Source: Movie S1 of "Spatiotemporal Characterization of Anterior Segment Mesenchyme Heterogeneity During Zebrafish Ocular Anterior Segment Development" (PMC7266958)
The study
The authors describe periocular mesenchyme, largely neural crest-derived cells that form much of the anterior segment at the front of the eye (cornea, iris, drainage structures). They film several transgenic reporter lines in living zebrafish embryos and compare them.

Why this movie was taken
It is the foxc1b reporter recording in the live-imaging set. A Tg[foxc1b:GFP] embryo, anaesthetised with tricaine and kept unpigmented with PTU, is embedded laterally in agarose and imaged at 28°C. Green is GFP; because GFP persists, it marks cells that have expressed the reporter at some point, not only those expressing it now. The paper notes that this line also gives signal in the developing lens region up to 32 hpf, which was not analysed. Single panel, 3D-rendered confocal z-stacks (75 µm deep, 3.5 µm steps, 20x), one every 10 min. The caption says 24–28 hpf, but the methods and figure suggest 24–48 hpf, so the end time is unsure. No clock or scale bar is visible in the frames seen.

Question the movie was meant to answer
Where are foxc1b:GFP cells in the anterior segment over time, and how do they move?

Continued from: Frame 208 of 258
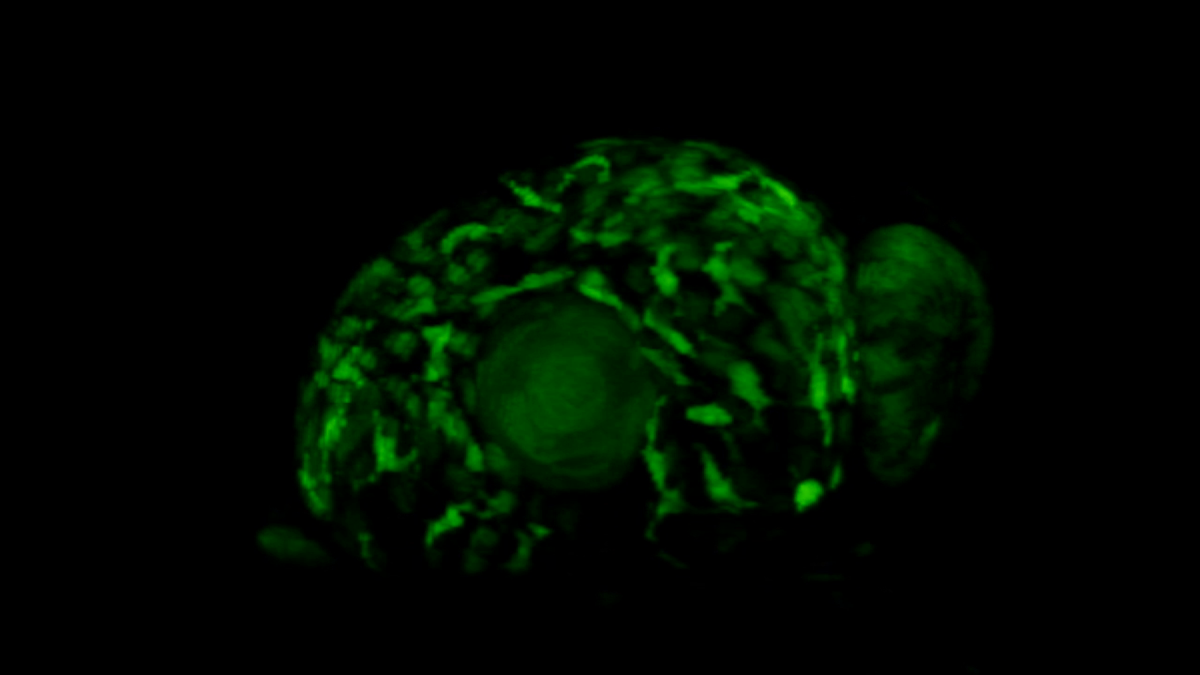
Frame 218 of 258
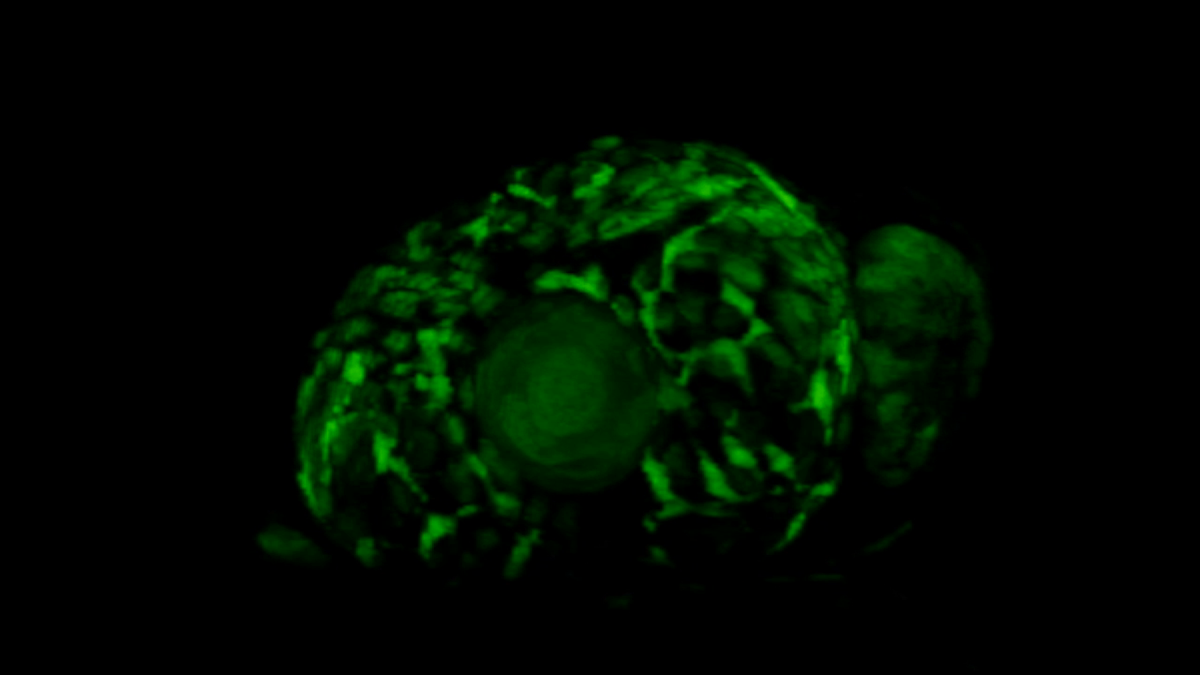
Foxc1b:GFP cells are breaking the arc around the upper lens and linking up instead in the dorsonasal gap, so my last note's closing arc was temporary. The end-to-end spindles first shorten into separate wedges. One cell then lies flat on the lens top, while those farther nasal join processes and bodies into an open ring away from the lens edge. This is the third such ring, which favours repeated, reversible contact over a stable tissue boundary, although overlap in depth could make some links look real. At the same time a dark, unlabelled cleft opens between this group and the densely packed cells of the dorsal rim; it may mark the edge of the cup, but nothing here identifies it.

The round, bright cell below the placode becomes lobed and elongated, then two spindles lie there. That fits the division I suggested, but a spindle was already nearby and could be one of them. The oval cell nearer the lens probably lengthens and moves ventrally; two parallel spindles then occupy that area, by division or by a neighbour's arrival.

Nasal cells now form a ventrally pointing row, while the tissue beneath the lens remains sparse, with a few more dim profiles. Lens and placode signals changed little.

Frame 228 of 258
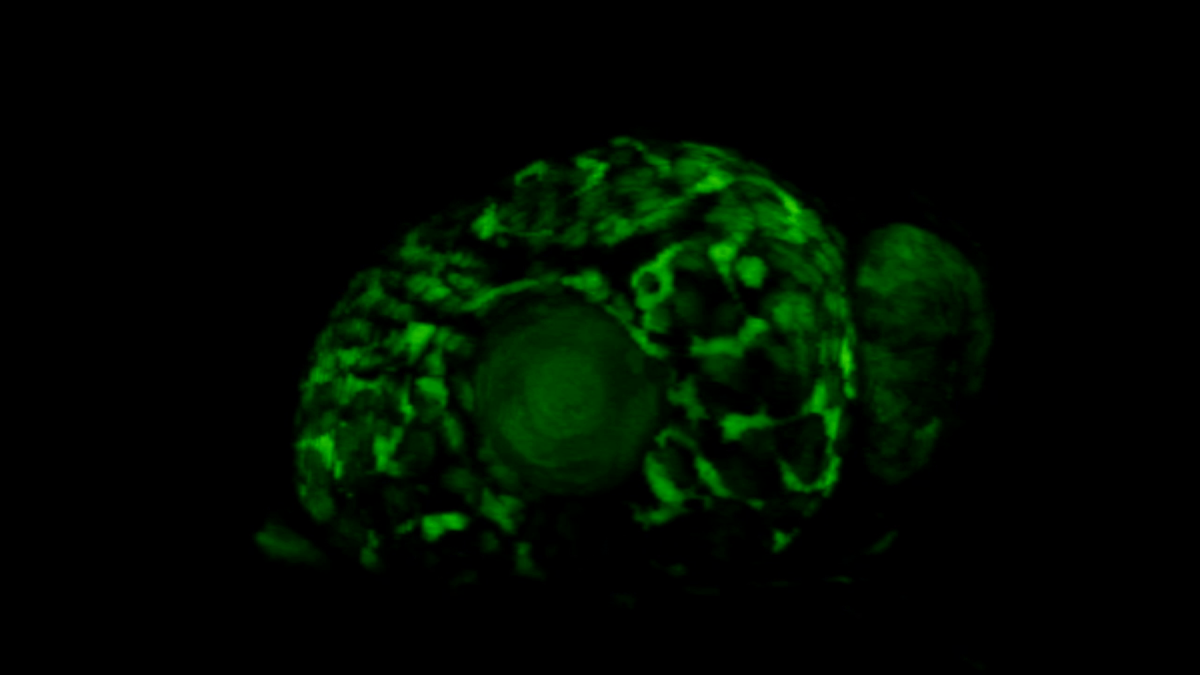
Foxc1b:GFP cells are letting go of the dorsonasal ring and stretching along the lens again, so the upper arc that I said was breaking is partly re-forming. The ring first thins to threads while a compact body gathers at its lens-facing side. It then opens, leaving a thick bar below and an upper cell curled around a small, dim round centre, perhaps a weakly labelled neighbour. Two bright, round cells also appear there, one with a tail; retraction or division could explain them.

Along the lens, a small dorsonasal cell lengthens into a strand hugging the border, and a long dorsotemporal spindle nearly meets the cell on top, supporting the edge as a reusable track.

Beside the placode, a spindle becomes round and bright, then adjoining elongated profiles lie there, so division is plausible. Nearby processes outline another open loop, again suggesting reversible contact. The tissue beneath the lens remains nearly empty.

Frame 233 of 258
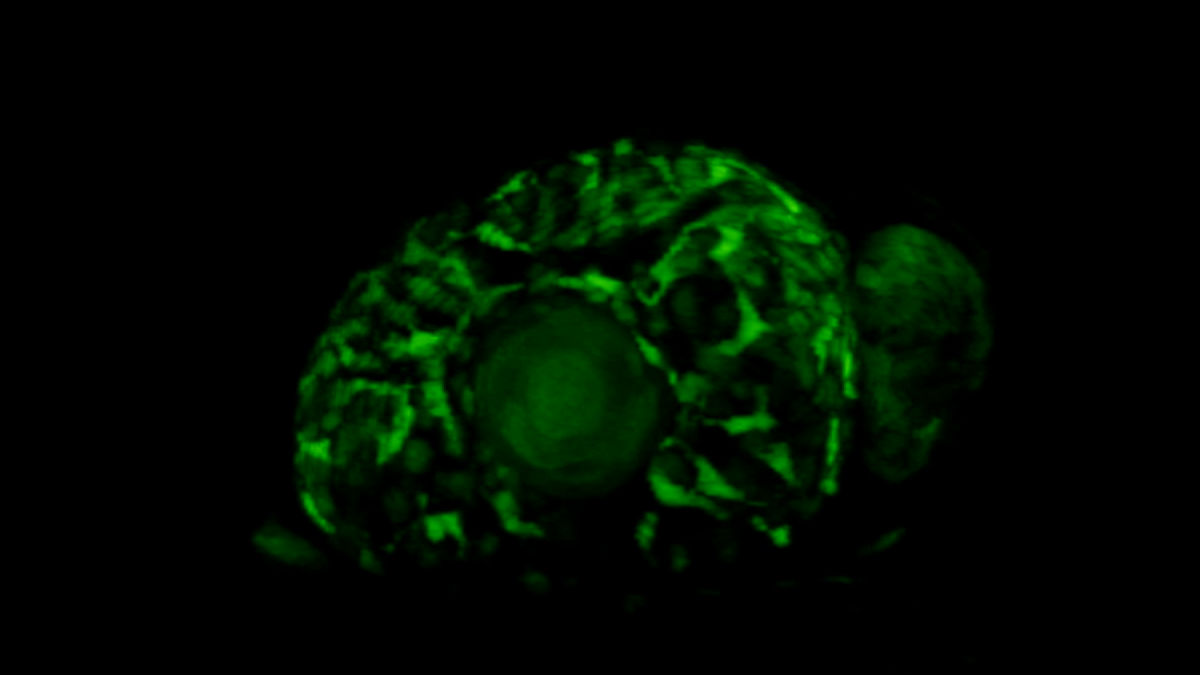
Foxc1b:GFP cells are dissolving one set of contacts while making others, still with no stable sheet. The loop beside the placode comes apart: the bridging cell pulls in its long process and shortens into a bar with small protrusions toward the lens, leaving a narrow spindle on the placode side and a wedge inside. Meanwhile the two lower nasal spindles join more broadly at their ventral ends around a dim, round profile, possibly a weakly labelled cell.

In the dorsonasal gap, the thick bar probably becomes the triangular cell now curving up its nasal side, and the curled cell opens into a thin hook. The two bright, round cells give no recognisable daughter pairs, so division there looks less likely than I allowed.

The nasal lens-border strand lies farther ventrally, nearly meeting the next cell, while the dorsotemporal spindle shortens. Below the lens, a temporal cell extends toward the midline and small nasal profiles lie opposite, but earlier extensions there stalled, so this may be probing.

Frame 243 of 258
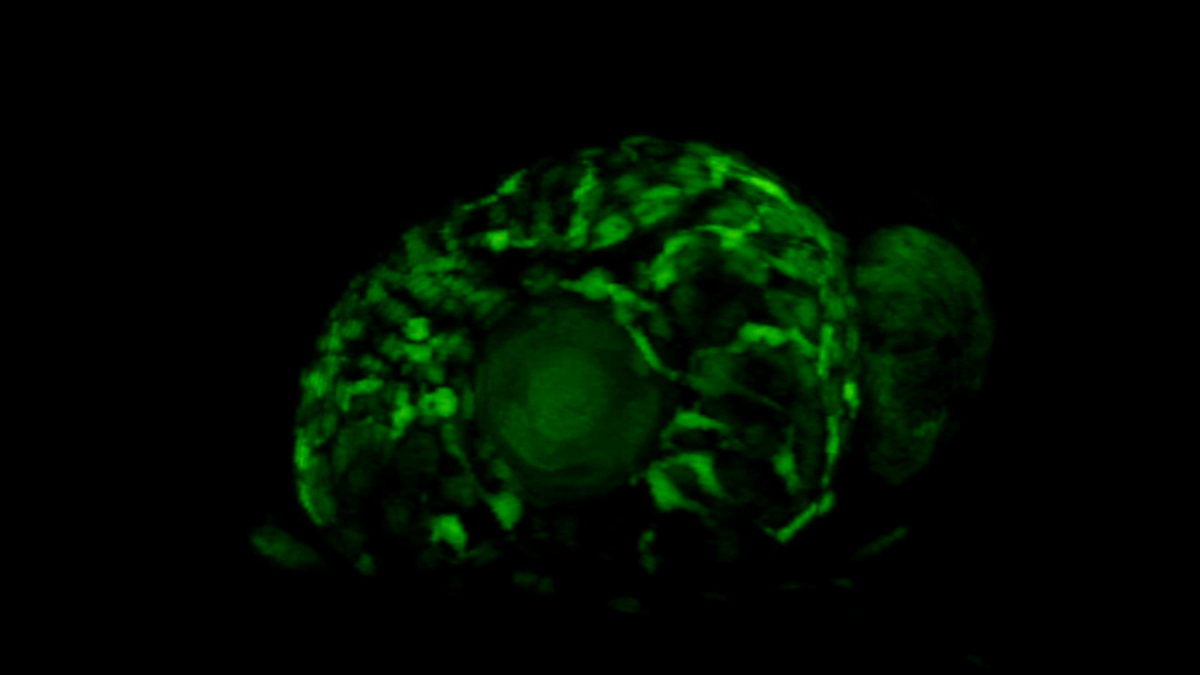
Foxc1b:GFP cells on the two sides of the lens now behave differently: temporal cells contract and round up, while nasal cells re-link along the lens and ventral rim. Temporally, the strand and arch beside the lens break into compact profiles, several round and bright. Some may be entering mitosis, but no daughters are visible and retraction would look similar. The temporal cell below the lens draws in its midline extension and becomes compact, with a thin thread running dorsally, so that extension was probably probing again.

Dorsonasally, the border strand lengthens and joins the cell on the lens top, while the hook withdraws and the triangular cell loses its dorsal arm, then stretches toward the placode. The two lower nasal spindles part ventrally and later meet dorsally, further evidence that contacts are reversible. Along the nasoventral margin, a process bridges two cells and thickens into a bar, perhaps using the cup rim as a second track. The ventral midline remains sparse.

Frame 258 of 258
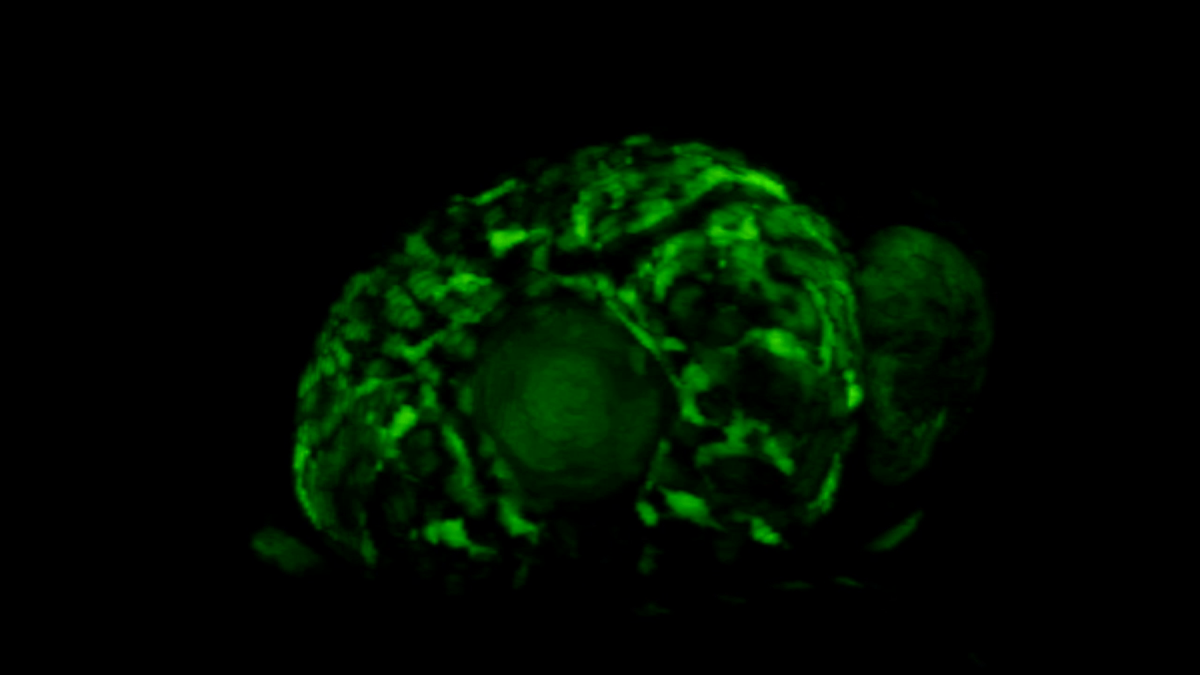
Foxc1b:GFP cells end the movie still crawling, linking and separating around the lens, without the nasal cells settling into a sheet. At the nasal lens border, the long strand gains a thick body at its ventral end; the thread above it then thins while the body stays close to the same place and becomes branched. This again fits a cell body gathering at the end of its leading process, although a neighbour joining the strand is possible.

Below it, the paired nasal spindles separate and a fine thread reaches the placode-side spindle. The thread thickens to close a ring, which then collapses into a branched cluster. The nasoventral rim bar breaks up and a compact cell lies farther inward, so I read that contact as temporary too.

Temporally, the round cells spread into branched shapes and a strand re-forms beside the lens. With no clear daughter pairs, retraction now seems likelier than mitosis. Foxc1b:GFP cells thus occupy the dorsal, nasal and temporal eye, densely at the dorsal and temporal rim, but the ventral midline stays sparse and none clearly crosses the lens.

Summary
Foxc1b:GFP cells, probably mostly neural crest-derived mesenchyme, populate the front of the eye as individually crawling cells that touch, release and sometimes divide. The movie holds 52 different images; at one stack every 10 min these need at least 8.5 h, so 24–28 hpf does not fit. The hpf values below assume 24–48 hpf spread evenly, or about 28 min per image. At the start, lens and probable olfactory placode carry most of the signal, with few separate cells. By frame 37 (about 27 hpf), cells along the dorsal rim have increased and many more lie temporally; by frame 72 (about 31) cells also run down the nasal side, one probably along the lens edge. By frame 133 (about 36), both flanks are populated and nasal cells are often branched. The clearest probable division falls between frames 158 and 173 (about 39–40), and by frame 183 (about 41) nasal cells form ventrally pointing spindles. Cells then build, break and partly rebuild an arc around the upper lens (frames 198–228, about 42–45). At the end the dorsal, nasal and temporal eye is well populated, the cells still change shape and contacts, and the ventral midline stays sparse, though scattered profiles have slowly appeared there.

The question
The movie answers this partly. Foxc1b:GFP cells go from a few near the rim (frame 1) to a broad population around the lens (frames 133–258), densest dorsally, temporally and nasally and sparsest at the ventral midline. They move mainly inward from the rim and ventrally along both flanks (frames 37–107), then with more pauses, reversals and temporary contacts (frames 158–258), so movement looks individual and only loosely coordinated. The authors' own tracks (Video 6) agree: many nasal paths start dorsonasally, paths run down both flanks, later segments mostly stay in ground already reached, and none enters the central lens or the ventral midline. Other work likewise finds eye-bound crest crossing the dorsal rim as single cells with only thin contacts (PMC7323998). Persistent GFP, crowding, shifts in imaged depth, long gaps between images and the uncertain end time prevent reliable lineages, speeds or entry times, and cells newly accumulating GFP could pass for arrivals. One reporter alone cannot support comparison with other lines.

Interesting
The lens signal about doubles from frame 37 to frames 92–107 (about 32–34 hpf) and then levels off. The outer lens next loses about a fifth of its signal while the centre holds, so a fairly even disc at frame 133 becomes a bright core in a dimmer shell by frames 228–258. Reporter production may end near 32 hpf, the stage to which the paper reports lens signal, with early fibres keeping their GFP and later fibres making none. Fairly sure of the pattern, less of the cause, since depth and optics could contribute. Test with foxc1b in situ hybridisation and a photoconvertible reporter.

Cells repeatedly stretch along the dorsal and nasal lens border, probably move both ways and sometimes leave it (frames 47–62 and 158–258). The lens surface matrix may act as a reusable track. Moderately sure of the alignment; the guidance is a guess. Test by removing the lens or mosaically blocking integrin adhesion, then tracking cells.

Nasal cells repeatedly form open rings that break again, some around dim round centres (frame 228). These could be contact-repulsion encounters or cells surrounding weakly labelled neighbours. Fairly sure that links are reversible, unsure of their meaning. Test with membrane and nuclear labels at higher depth and time resolution, and N-cadherin perturbation.

